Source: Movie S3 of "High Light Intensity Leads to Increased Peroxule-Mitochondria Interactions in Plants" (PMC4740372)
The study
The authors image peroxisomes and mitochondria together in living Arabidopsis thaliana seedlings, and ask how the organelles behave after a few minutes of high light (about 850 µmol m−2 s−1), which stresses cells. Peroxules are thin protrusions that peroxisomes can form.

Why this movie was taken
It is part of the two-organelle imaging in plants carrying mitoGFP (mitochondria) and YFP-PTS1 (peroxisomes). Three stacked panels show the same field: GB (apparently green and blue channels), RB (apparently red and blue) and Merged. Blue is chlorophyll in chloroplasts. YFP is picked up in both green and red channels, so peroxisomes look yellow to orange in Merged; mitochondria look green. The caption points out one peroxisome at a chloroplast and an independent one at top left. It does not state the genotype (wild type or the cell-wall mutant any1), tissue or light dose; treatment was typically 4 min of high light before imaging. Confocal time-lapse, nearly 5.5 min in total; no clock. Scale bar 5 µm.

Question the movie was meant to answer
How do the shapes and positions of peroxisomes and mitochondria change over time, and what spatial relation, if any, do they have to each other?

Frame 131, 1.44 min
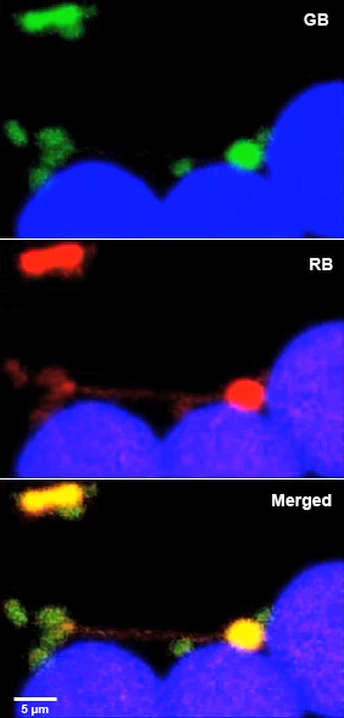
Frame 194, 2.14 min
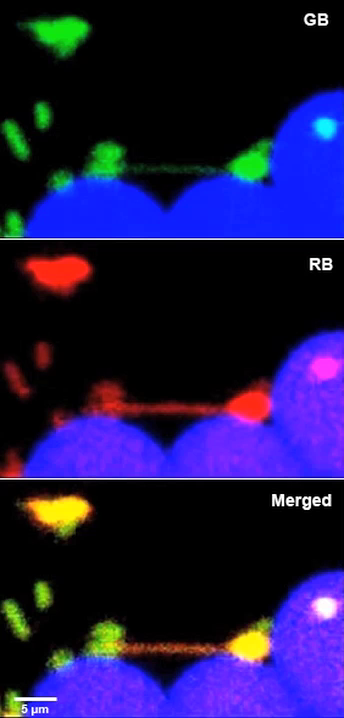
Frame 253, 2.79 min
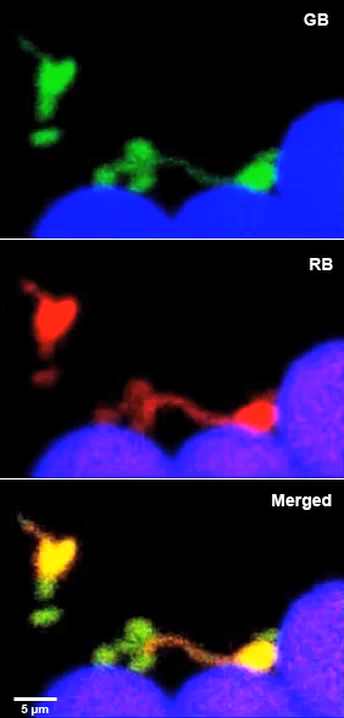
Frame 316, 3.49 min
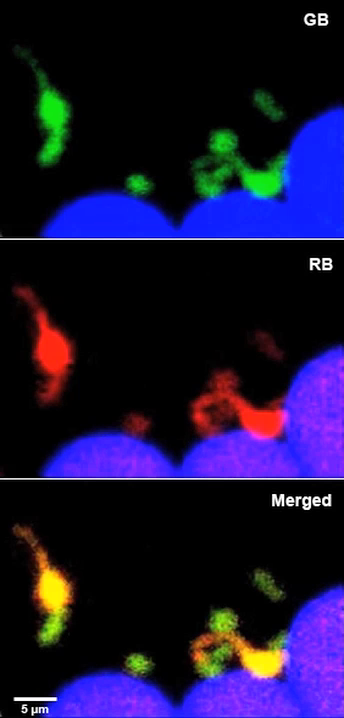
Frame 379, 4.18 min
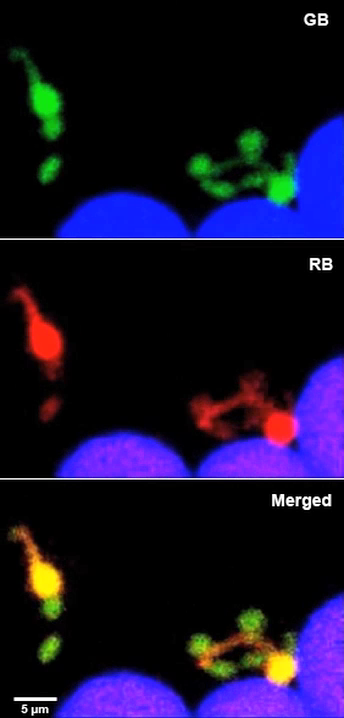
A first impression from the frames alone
A peroxule is drawn out by the body leaving a nearly fixed tip. The frames show a pointed corner staying nearly in place while the body moves away toward the chloroplasts, leaving a YFP-PTS1-filled tail that roughly doubles between 2.79 and about 2.90 min. The right-hand peroxisome also lengthens from its body end later (about 3.6-4.9 min). Peroxules are usually described as growing outward from a body. Inference: the tip is anchored, so some peroxules may be drag tubes made by body movement against a tether, not active outgrowths.

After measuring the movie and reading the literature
Peroxisome swings away, its thin tail staying put
In one peroxisome of a light-stressed plant cell, the body swung and moved about 7 µm away while the end of its thin tail stayed almost still, so here the tail lengthened because the body left and not because the tip grew outward.

First, what was not tested: no ER, actin or contact-site marker, no z-stack and no force test exists for this movie, so a tether is inference.

What is seen, in one peroxisome: peroxules are usually described as tubes a peroxisome sends out. Here, across frames 234-270, the upper-left body travels about 7 µm towards the chloroplasts, while the tip moves 0.1-0.7 µm relative to them. The event contains no cut, although true images arrive only every 4 s or so. The peroxisome was already 8-9 µm long with a pointed left corner. It swung about that corner, 9 to 49 degrees, at a near-constant 5-6 µm; within one interval the distance then jumped to 8 µm and a thin orange thread appeared. Later it shortened as the body came back.

Measurements against a fixed anchor: just before the event the tip moved 1.7 µm in y while the chloroplasts moved 0.2 µm; after it, the chloroplasts moved right about 3 µm and the tip did not follow. The end-to-end length rose only to 10.8 µm, so part of the new tail is redistribution. Fixed-tip lengthening is therefore claimed for the event only.

Counts: of 6 lengthening episodes noticed in S3 and S4, a fixed tip was tracked in 2 (this one; and a weaker S4 case whose start was out of focus and whose spot moved 0.7 µm) and seen by eye in 1. One S4 peroxule extended tip first, one moved at both ends, and the right-hand S3 peroxisome was ambiguous because its chloroplasts moved too. Before that, its tip had come in about 15 µm with the body nearly still, which shows the method detects moving tips. The sample was not systematic; S5 and S6 were not scored, and the low-light control was not opened.

The source paper mentions this peroxule in the legend and swivelling peroxisomes in the text, not a still tip; Figure 3G describes the body-fixed case. The nearest paper opened reports drp3a tubular peroxisomes tethered to and pulled by ER; mammalian peroxisomes elongate when pulled against an ER tether. What is left is a measured non-drp3a peroxule case. The tweezers paper most likely to pre-empt it was unavailable.

Verdict: real body-led lengthening in one clean case; a held end likely (about 60%), passive drag untested; a new case of a known kind.

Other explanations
1. Pivot and shape change of a tubular peroxisome along an ER/actin path without a tether, bulge sliding down a pre-existing tube. For: 8-9 µm long beforehand, only 10.8 µm at 264; tip not fixed before and after the event. Against: the tip stands still through a 60-degree turn. About 28%.
2. Pre-existing tail revealed by refocusing. For: frames 243-252 smeared, 255 onward look sharper. Against: body displacement is real; corner visible from about frames 192-210; sharpness score shows no jump (15.3-17.6), though it also misses the visible change so it is weak. About 8%; cannot be excluded without z-stacks.
3. Active tip growth. Against: tip nearly static while the body leaves. About 2% here; seen in another peroxisome in S4 (frames 75-78).
4. Sample drift. Against: about 0.8 µm against 7 µm. Under 1%.
5. Tail is a mitochondrion. Against: orange in Merged and continuous with the peroxisome. Under 1%.

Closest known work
Nearest opened: PMC3721060 (Barton 2013, passages): same lab; tubular peroxisomes of the Arabidopsis drp3a mutant contorted, pulled apart and broken as ER reorganises, 'strongly tethered to the ER'; recalls peroxules extending and retracting along ER tubules. Same: pulled, ER-held plant peroxisomes. Left as new: a measured, non-drp3a case in which a peroxule lengthens with tip nearly still and body leaving; no such case in the passages read.
PMC5888202 (Castro 2018, passages): mammalian; pulling apart requires a tether, and motor pulling on ER-tethered peroxisomes elongates them. Same principle; other organism, microtubule-based.
PMC4809892 (Sparkes 2016, passages): tweezer pulling of peroxisomes by chloroplasts (Gao 2016, PMC4704594, unavailable). Gao may already show pulled peroxules; that could not be checked and would lower novelty.
PMC10726010 (2023, passages): stromules shaped, pulled out and released at ER contacts; cites Gunning 2005 on stromule tensioning and anchoring. Same idea, other organelle.
PMC5815851 (search opening only): stromules anchored on actin.
PMC8154099 (passages): says factors in peroxule production remain to be determined; no body-led mode in the passages read.
Sinclair 2009 known only through citations.

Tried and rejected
Drift, cuts and mitochondrial bleed-through as sources of the effect. Automatic leftmost-orange tracking of the right-hand peroxule was unreliable while mitochondria lay at its left; replaced by a red-minus-green kymograph. Chloroplast registration in S4 is unusable as a drift control after about frame 57, as it follows a moving neighbour. Laplacian sharpness is weak evidence on focus. S5 and S6 sheets too coarse to score. Rejected on re-check: my earlier statement that the tip keeps moving with the chloroplasts to the end of the movie, which is true in y only.

